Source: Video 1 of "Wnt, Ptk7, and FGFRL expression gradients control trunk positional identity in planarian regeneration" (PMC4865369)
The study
The authors use RNAi in the planarian flatworm Schmidtea mediterranea to lower the activity of regionally expressed signalling genes, amputate the animals, and examine body patterning along the head-to-tail axis. The genes include ptk7 (a kinase-dead Wnt co-receptor) and wntP-2 (a Wnt ligand). Planarians normally have a pharynx, the feeding organ, and a mouth in the trunk.

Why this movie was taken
It accompanies the still images of live feeding animals. It shows a live ptk7(RNAi);wntP-2(RNAi) animal, a trunk fragment at 21 days of regeneration, given liver paste as food. There is no fluorescent marker or stain described; colours are those of the animal and its surroundings. Single panel, 117 frames, no labels. The first and last frames show a small brownish body near the centre and a much larger pale orange-pink object at the right; the paper does not identify the large object. Frame interval, duration and scale are not given. No control animal is described for this movie.

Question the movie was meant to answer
How does this double-RNAi animal behave when offered food, and which body structures, if any, take part in feeding?

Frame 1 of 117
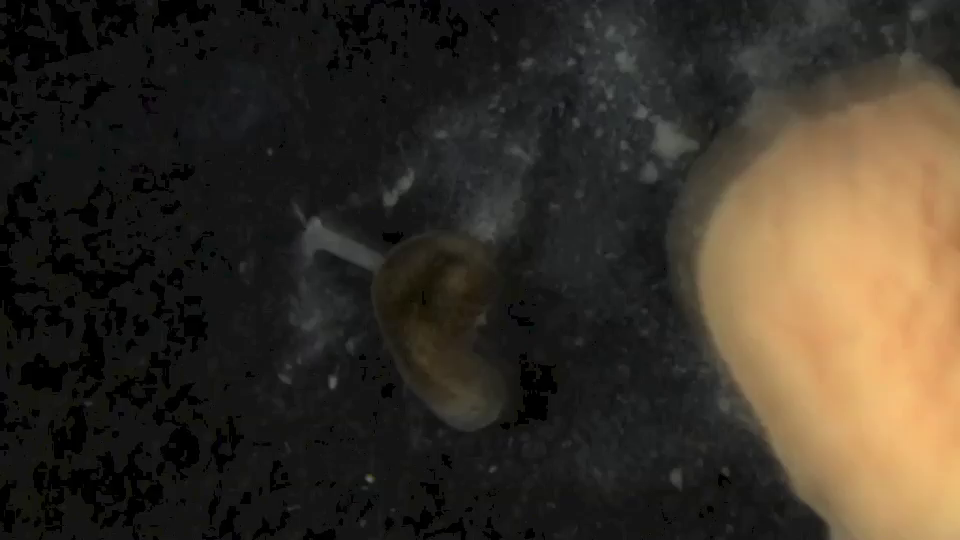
A planarian eats through its pharynx, a muscular, ciliated tube normally kept in a pouch in the mid-trunk. When the animal senses food, the pharynx pushes out through a ventral opening and ingests by contractile peristalsis (PMC3985184), passing material into the branched gut. One trunk pharynx and one mouth are normal, and where they form depends on positional signals, many of them Wnt components, expressed regionally in body-wall muscle. This fragment had to regrow a head and tail while ptk7 and wntP-2 were lowered, so the feeding test asks whether altered trunk identity yields feeding organs in unusual numbers or places, and whether they work.

The animal is already in a feeding posture: its pigmented body is bent, and a pale, unpigmented tube, almost certainly an everted pharynx, reaches out past the body margin and widens at its free tip beside a cloud of pale particles that is probably liver. Its extension implies that food sensing and pharynx muscle function, but one frame cannot show swallowing. I can make out only one clear pharynx. A tiny pale nub also shows at the concave margin on the other side of the body; it could be the tip of another tube, food or mucus. The paler body end may be newer, less pigmented tissue, but without distinct eyes I cannot assign head or tail. The large object nearby remains unidentified.

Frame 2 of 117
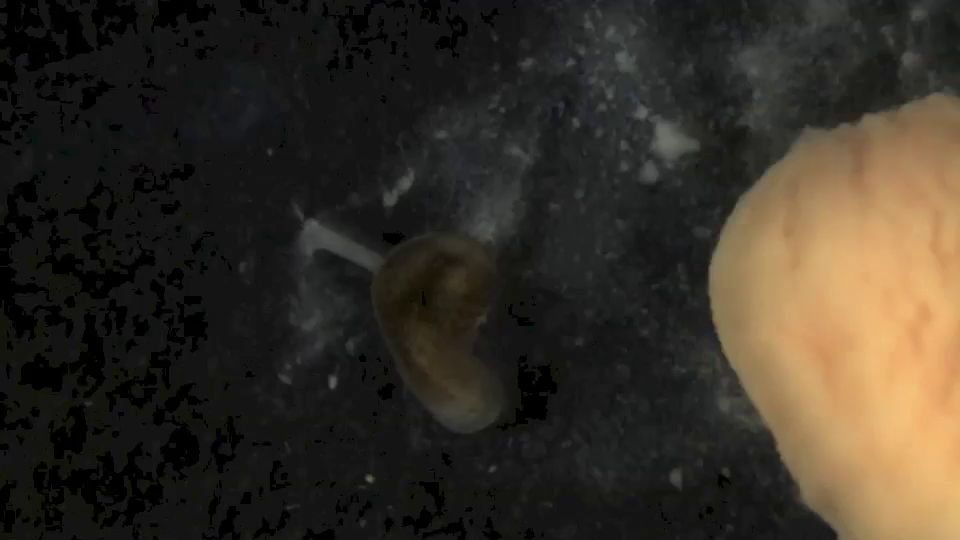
The animal holds its feeding posture. The body keeps its bend, and the pharynx stays extended to the same length with its widened tip beside the same particles. No contraction wave along the tube or inflow of food can be made out, so pumping and swallowing remain unproven. Holding the tube out probably needs sustained muscle tone in the pharynx wall, but a single frame step is too short to test this.

The clear change is outside the planarian: the large object loses a blurred double edge and its creased surface sharpens, as if it had just come to rest. It could be a lump of liver or the experimenter's fingertip; the paper does not say. The animal neither contracts nor withdraws its pharynx, but the interval is too brief to conclude that it ignores the disturbance. Still only one pharynx is clearly visible.

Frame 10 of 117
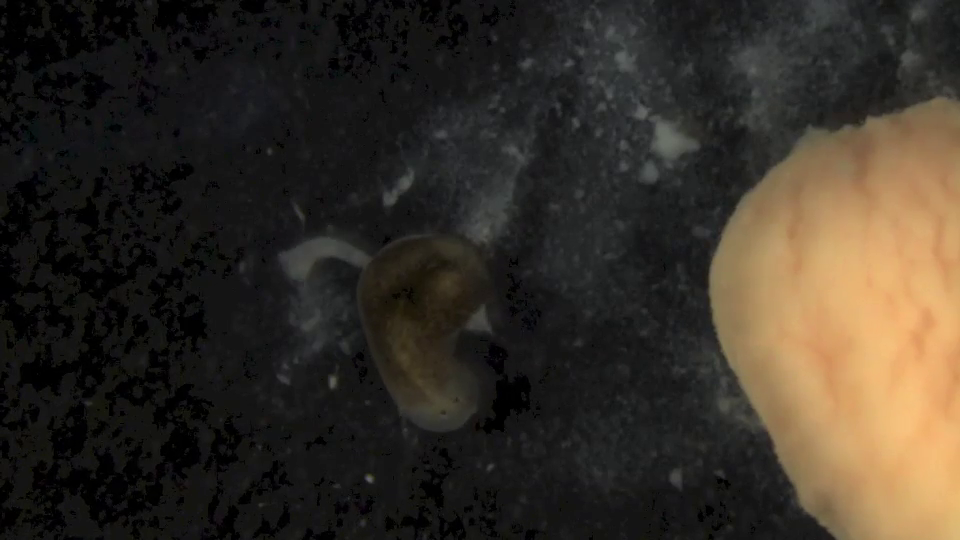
The animal probably has a second pharynx out. The pale nub at the concave body margin, across the body from the first tube, grows steadily into an unpigmented flap with a flared tip, its exposed area increasing more than tenfold. Its look matches the first pharynx tip, but the body also shifts away from that side, so it may be uncovered rather than actively extending. Food stuck to the margin is less likely, given its smooth edges. If confirmed, lowering ptk7 and wntP-2 has allowed an extra feeding organ to form and respond to food.

The first pharynx changes from straight to arched, and its tip broadens and turns toward the pale particles. Unequal contraction of its longitudinal muscle, under the pharynx's own nerve net, probably bends it. This looks like active probing, though swallowing remains unseen.

Two dark spots are now clear in the paler end, most likely eyes, so I can now call that end the head.

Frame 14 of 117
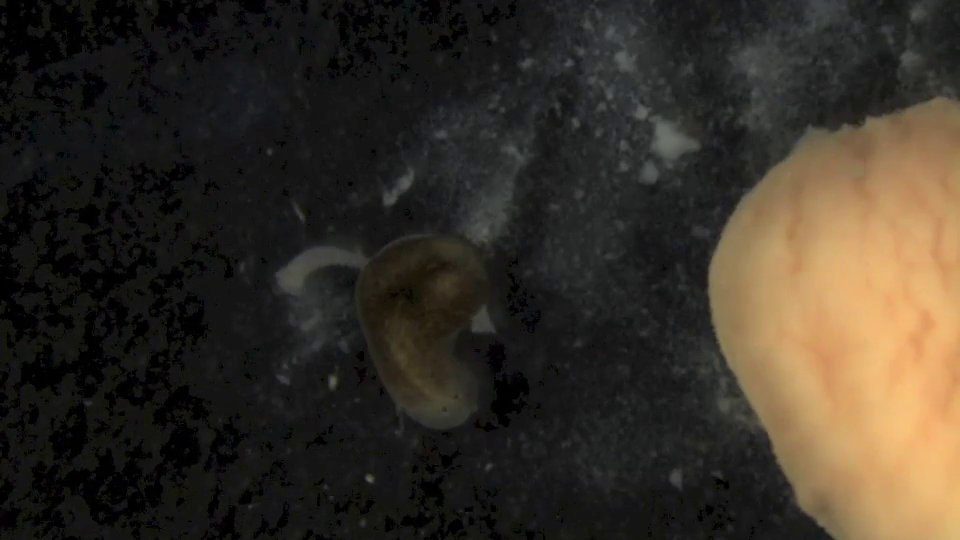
The two pale tubes are moving separately from the trunk, which strengthens the case that both are everted pharynges with working muscle. The body holds its bend and drifts only slightly, yet the flap on the concave side swings outward, clearing the body margin and squaring off into a wedge with a broad free edge. A flap merely uncovered by the shifting body should not change shape this way, although a tilt of the tube could contribute. The flare fits the widened tip of a pharynx, but its base and mouth opening are still hidden.

The first pharynx arches further, and its tip narrows and hooks down toward the pale particles. Stronger longitudinal contraction along the inner side of the curve, with circular contraction near the tip, probably produces this. The two tubes change differently, so each may be under local control, as known pharyngeal nerve nets would allow. No food is seen travelling along either tube, so ingestion remains unproven.

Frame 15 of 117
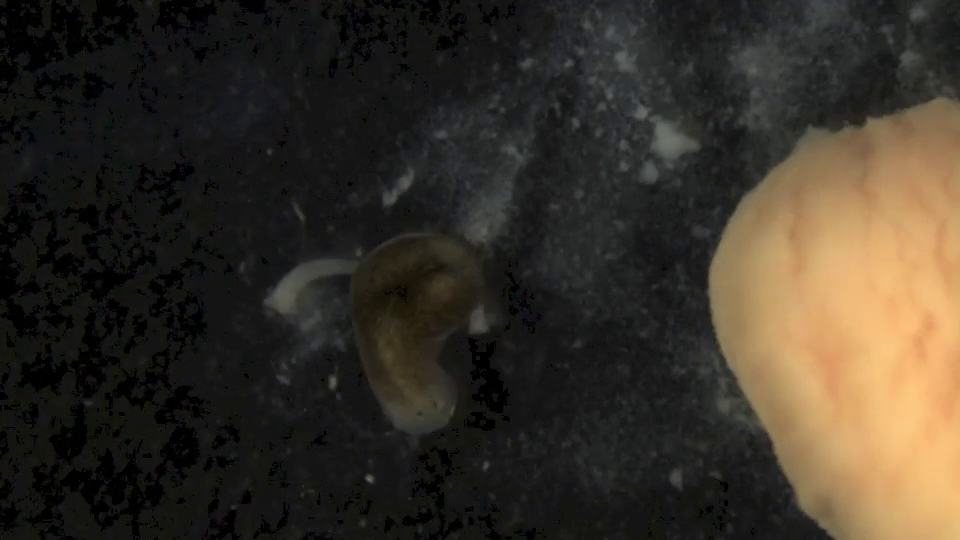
The head swings toward the side bearing the first pharynx while both pharynges stay out, so the body wall and feeding organs are moving at the same time. The eye-bearing end shifts away from the concave side and the bend opens a little, probably because longitudinal body-wall muscle on the inner side relaxes while the opposite side shortens. The animal changes far more in this step than in any before it while the surroundings hardly change, so some time may be missing and the movement need not have been fast.

The first pharynx reaches further around its arch: its tip travels toward the particles well beyond the small shift at its base, and the tube looks slightly longer and thinner. A pharynx works as a muscular hydrostat, so circular contraction could lengthen it while one-sided longitudinal contraction curves it. The small point at its tip could be a lip or an attached particle.

The second tube narrows from a broad wedge to a slimmer flare. Circular contraction at its tip could do this, but so could rotation or partial covering by the body. No food is seen entering either one.

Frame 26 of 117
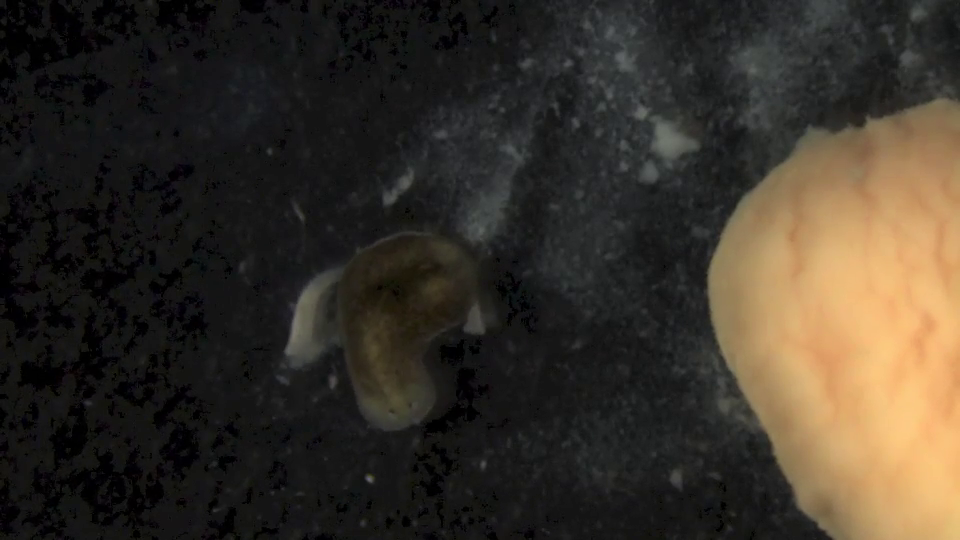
The first pharynx makes a full probing stroke and the liver beside it largely disappears, so this tube is a working muscular organ and may be eating. It first curls into a tight hook, drawing its tip back through the pale particles toward the body, then opens out and reaches headward along the flank. Shortening of longitudinal muscle on the inner side probably drives the curl; its relaxation, with circular contraction, could then straighten and lengthen the tube. Drifting water is an unlikely cause, since loose particles nearby stay put.

The particle cloud shrinks as the hooked tip works through it. Once the tube opens out, the gap between tube and flank is dark where particles had been. Uptake by the pharynx would explain this, though the sweep could have carried some of them along or beneath the tube, and no bolus is visible moving toward the gut.

The second tube stays out as a flared wedge with little change, so the two tubes are not moving in step. Meanwhile the head swings further toward the first pharynx's side, probably by continued body-wall contraction.

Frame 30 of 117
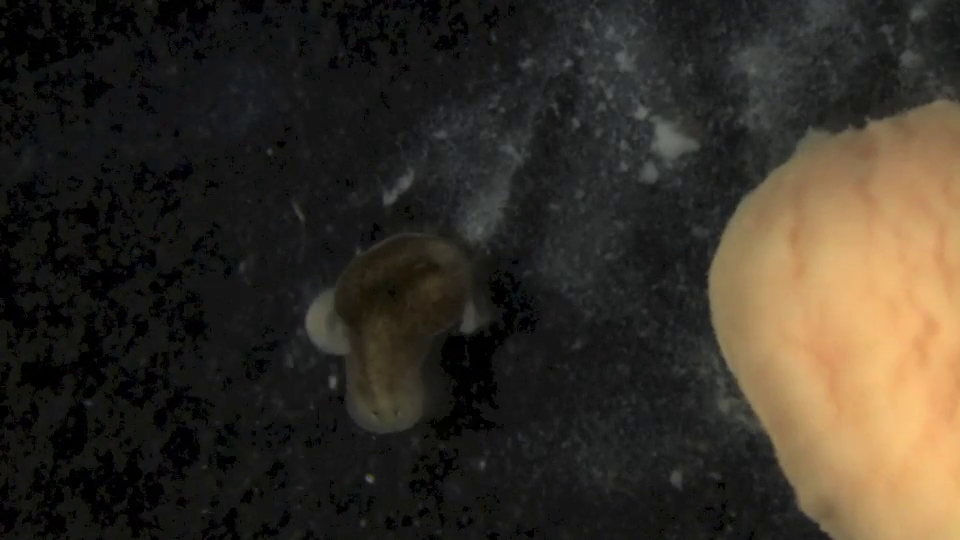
The first pharynx curls again, so the earlier hook was not a one-off. It shortens slightly and its tip bends inward over several frames, then in the last step it is rolled into a tight, rounded loop with the tip tucked against or under the flank. That step is a jump of the whole animal, like the one at frame 15, so time may be missing and the roll need not have been sudden. Longitudinal muscle along the inner side probably shortens strongly, perhaps with shortening of the whole tube. This could be probing or the start of withdrawal into the pouch; part of the tube is now hidden, so its true length is uncertain.

The liver patch here has mostly been cleared. Ground where particles lay, exposed as the tube curls away, is nearly bare, with only a faint remnant by the loop, while a particle closer to the head stays put. The food is therefore not just hidden under the tube. Ingestion is the likeliest cause, although particles could have been swept under the body, and no bolus shows.

The animal also straightens its front part as the head swings further toward this pharynx, and the flank behind the head narrows, probably through body-wall contraction. The second tube stays out but looks slimmer, possibly partly covered by the body, and does not join the curl.

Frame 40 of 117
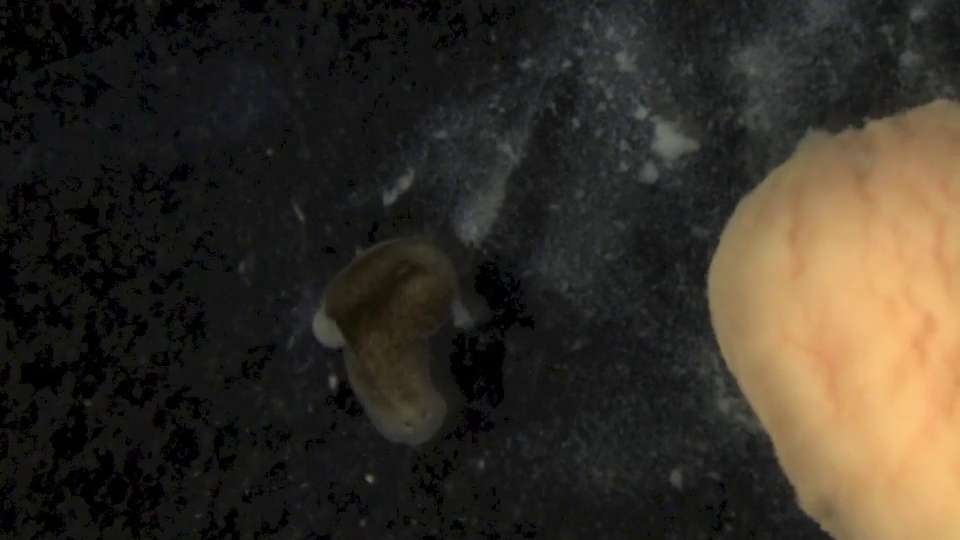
The animal reverses its head swing while both pharynges stay out. The eye-bearing end first holds still, then bends away from the first pharynx toward the second tube's side, deepening the body's concavity there. Longitudinal body-wall muscle on that side probably shortens while the opposite flank lengthens.

The first pharynx stays curled and its exposed loop shrinks steadily rather than reopening. The trunk margin slides over it, but its outer edge also draws inward, so partial retraction or tighter curling probably adds to the covering. This slow loss of exposure fits the start of withdrawal slightly better than another probing stroke, though the tube has not returned to its pouch.

The second tube narrows to a slim strip, flares back into a wedge, then slims again with its tip angled outward. Its flaring while the first stays curled supports separate muscle control, although tilting could contribute. No food is visible passing along either tube.

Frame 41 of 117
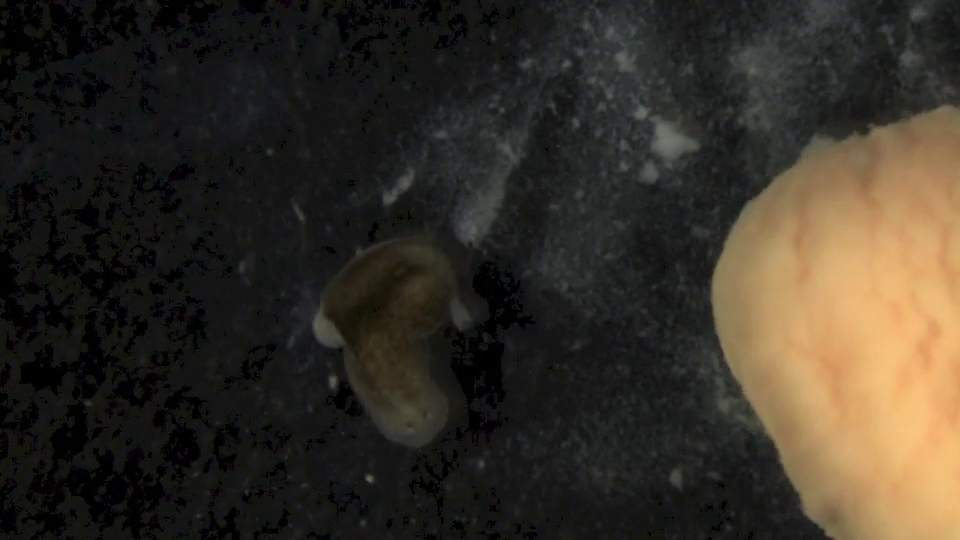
The animal holds its feeding posture, with both pharynges still exposed. The eye-bearing end moves very slightly further toward the second tube's side, continuing the swing already under way, but the step is too small to show a new muscle contraction. The first pharynx remains tightly curled against the flank, and slightly less of its loop shows, in line with its slow loss of exposure. The second tube stays out as a slim, outward-angled strip. Neither tube shows a contraction wave or food passing along it.

The large object creeps very slightly, while the scattered particles and the animal's trunk stay in place. The animal neither recoils nor retracts a pharynx, though one frame is too short to judge a response. The object has hardly moved since the second frame and has a ragged, crumbly edge, so it is more likely a lump of the food resting in the dish than a fingertip.

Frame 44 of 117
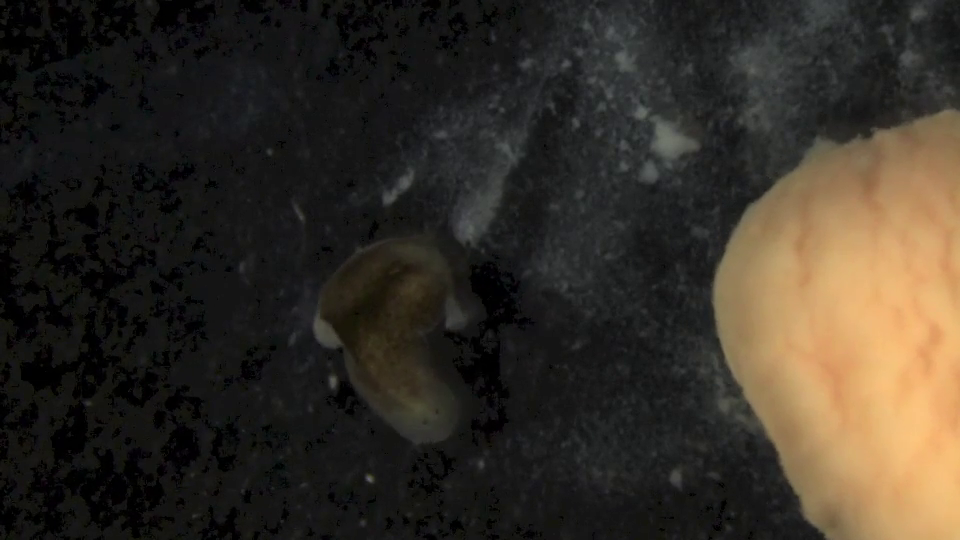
The animal keeps turning its eye-bearing end toward the second pharynx's side. The head tip shifts that way step by step while the trunk barely moves, so the bend is concentrated in the front half and the concavity around the second tube deepens. Longitudinal body-wall muscle on that side is probably still shortening. The eyes also become harder to see, so the head may be tilting or rolling slightly as it turns.

The second pharynx broadens again from a slim strip to a short, flared wedge, held closer to the trunk. Relaxing circular muscle near its tip, with some longitudinal shortening, could do this, but a small rotation would look similar. The first pharynx stays curled, and its exposed loop shrinks by about a fifth as the trunk margin edges over it. That continues the earlier trend and fits slow withdrawal, though covering by the body contributes. No food is seen entering or moving along either tube.

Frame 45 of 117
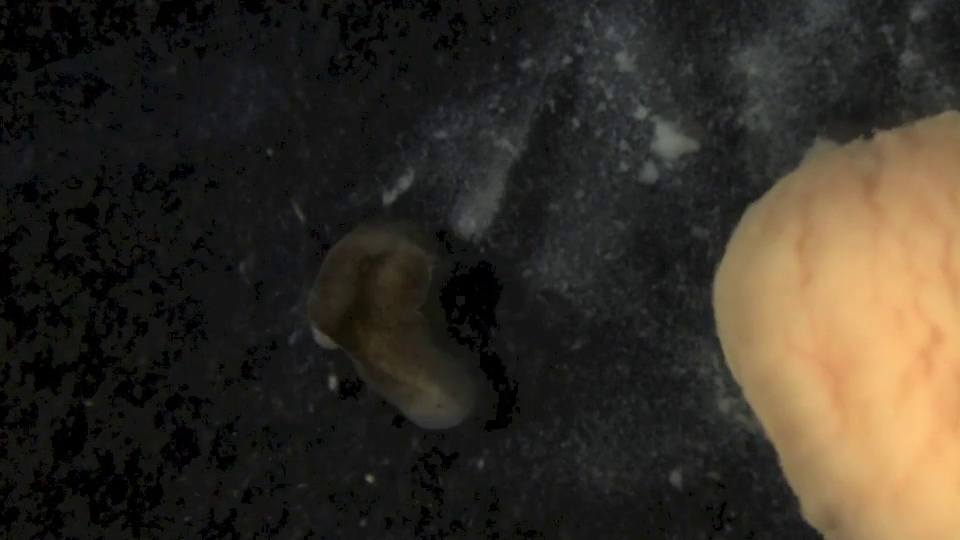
The second pharynx leaves view as a wedge, most likely pulled in or tucked beneath the trunk. The flared tube that stood off the concave margin is gone; what remains is a small notch and, nearer the tail on the same margin, a faint pale tuft that could be its tip or mucus. The trunk margin has moved away from where the tube lay, so the body did not simply slide over a stationary tube. Shortening of the tube's longitudinal muscle would draw it in, but inward folding under the animal would look the same, so return to a pouch is not shown.

The body wall changes in the same step: the trunk shifts and rounds up away from the concave side, while the head moves further toward that side. Only one eye is now distinct, consistent with a slight roll. Less of the first pharynx's loop shows, though it stays out. This could be a whole-body contraction. However, similar jumps came at frames 15 and 30, and such even spacing points to missing time in the recording, so neither the withdrawal nor the body movement can be called fast. No swallowing is visible.

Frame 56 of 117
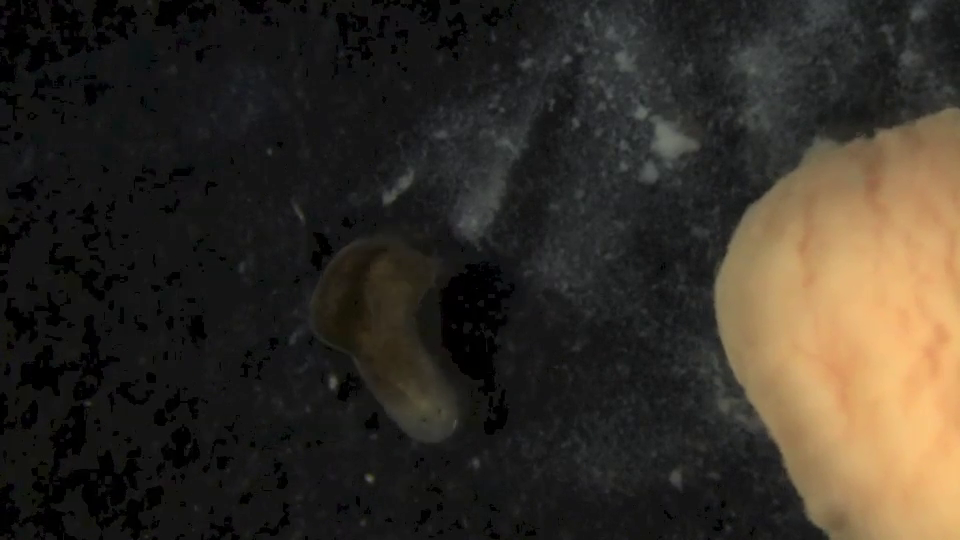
The animal has now taken its first pharynx out of view, so neither feeding tube is clearly exposed. The first pharynx's loop shrinks to a sliver against the flank and disappears by about frame 50, while the flank beside it shifts only slightly. Shortening of the tube's longitudinal muscle probably draws it in, which strengthens the earlier withdrawal reading. It could still be folded under the body, since the ventral mouth and pouch are hidden. The second tube left view earlier, so the two did not go together. A faint pale tuft stays on the opposite margin near the tail until late in the interval, so the second tube's tip may not have gone in fully, although mucus would look the same. Whether the animal has fed enough, been disturbed or is only pausing cannot be told.

Meanwhile the head swings back toward the first pharynx's side and extends, with both eyes visible again, so the suspected roll has probably reversed. At frame 55 the whole animal jumps again, which may be another gap: afterwards the head points slightly the other way, and the trunk's bulge and notch have smoothed into one even curve, probably through body-wall muscle relaxing or redistributing its tension. The pale midline streak behind the eyes may be an anterior gut branch, but it was already present and does not show food arriving.

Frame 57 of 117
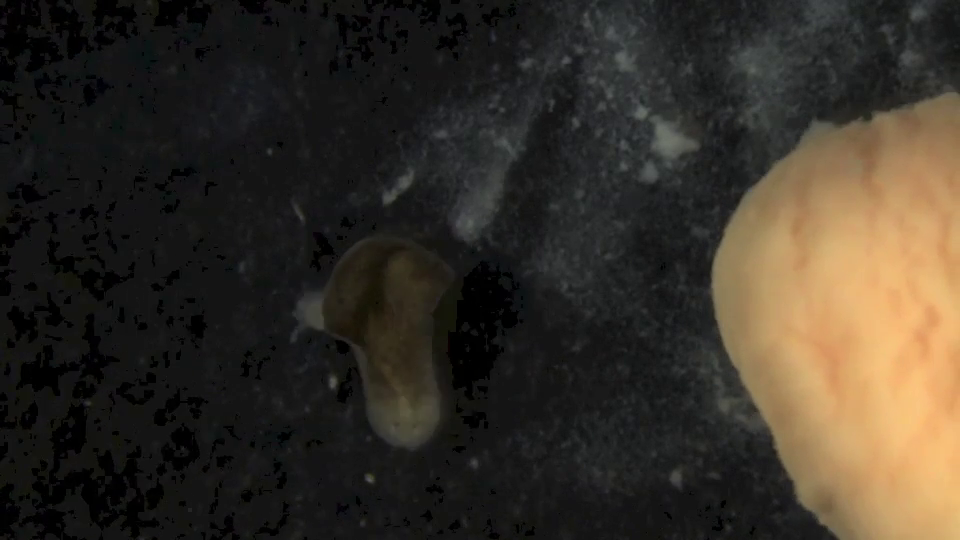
The animal exposes a pharynx again, so the earlier disappearance was not the end of feeding behaviour. A pale, unpigmented flap with an uneven free edge now stands out from the flank where the first pharynx was last seen, so it is most likely that tube. The trunk has shifted away from it, which would uncover a tube folded underneath, but the flap also reaches past the trunk's former margin, so some extension or unfolding probably adds to this. My reading of complete withdrawal is therefore weaker, since the tube may only have been tucked beneath the body. The second pharynx is not visible.

The body wall reshapes in the same step. The head swings toward the first pharynx's side with both eyes visible, the front half straightens, and the trunk bulge and notch return on the opposite side. Contraction of body-wall muscle probably drives this, though the jump is large enough that a recording gap is possible. No food is seen entering the tube.

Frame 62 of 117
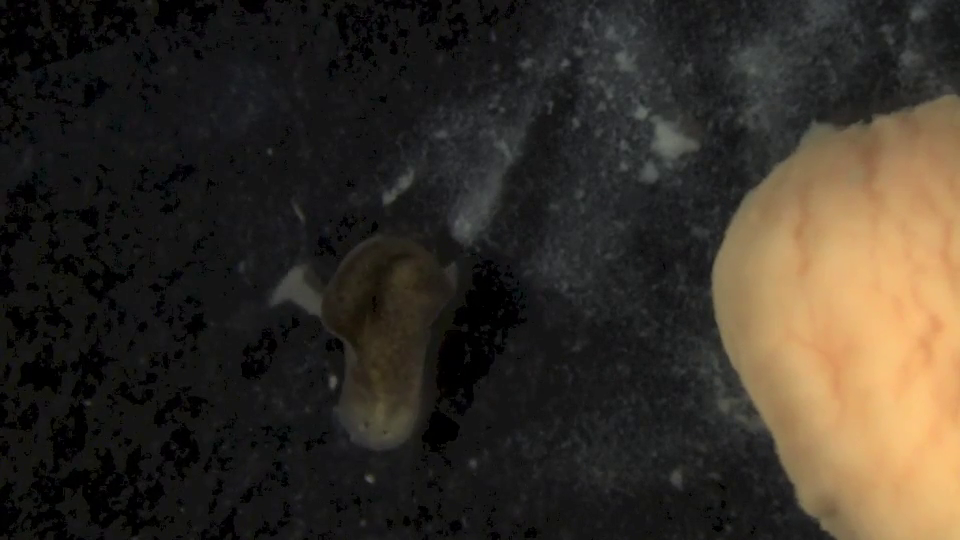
The animal is actively pushing its first pharynx out again. The tube lengthens steadily from the flank while the trunk margin beside it barely moves, so extension now explains the change better than uncovering. Its base narrows to a neck and its free end spreads into a trumpet that tips tailward. Circular contraction along the tube probably lengthens it, while relaxed circular muscle lets the lip flare, a shape suited to searching for or taking in food.

On the opposite trunk margin, a small pale point appears partway through the interval and grows slightly. It is probably the tip of the second pharynx, so its earlier disappearance was probably temporary, though a fold of body edge remains possible. If so, both tubes are out again, to very different extents.

The head swings gradually further toward the first pharynx's side with both eyes visible, probably through shortening of body-wall muscle on that flank. No food is seen moving along either tube.

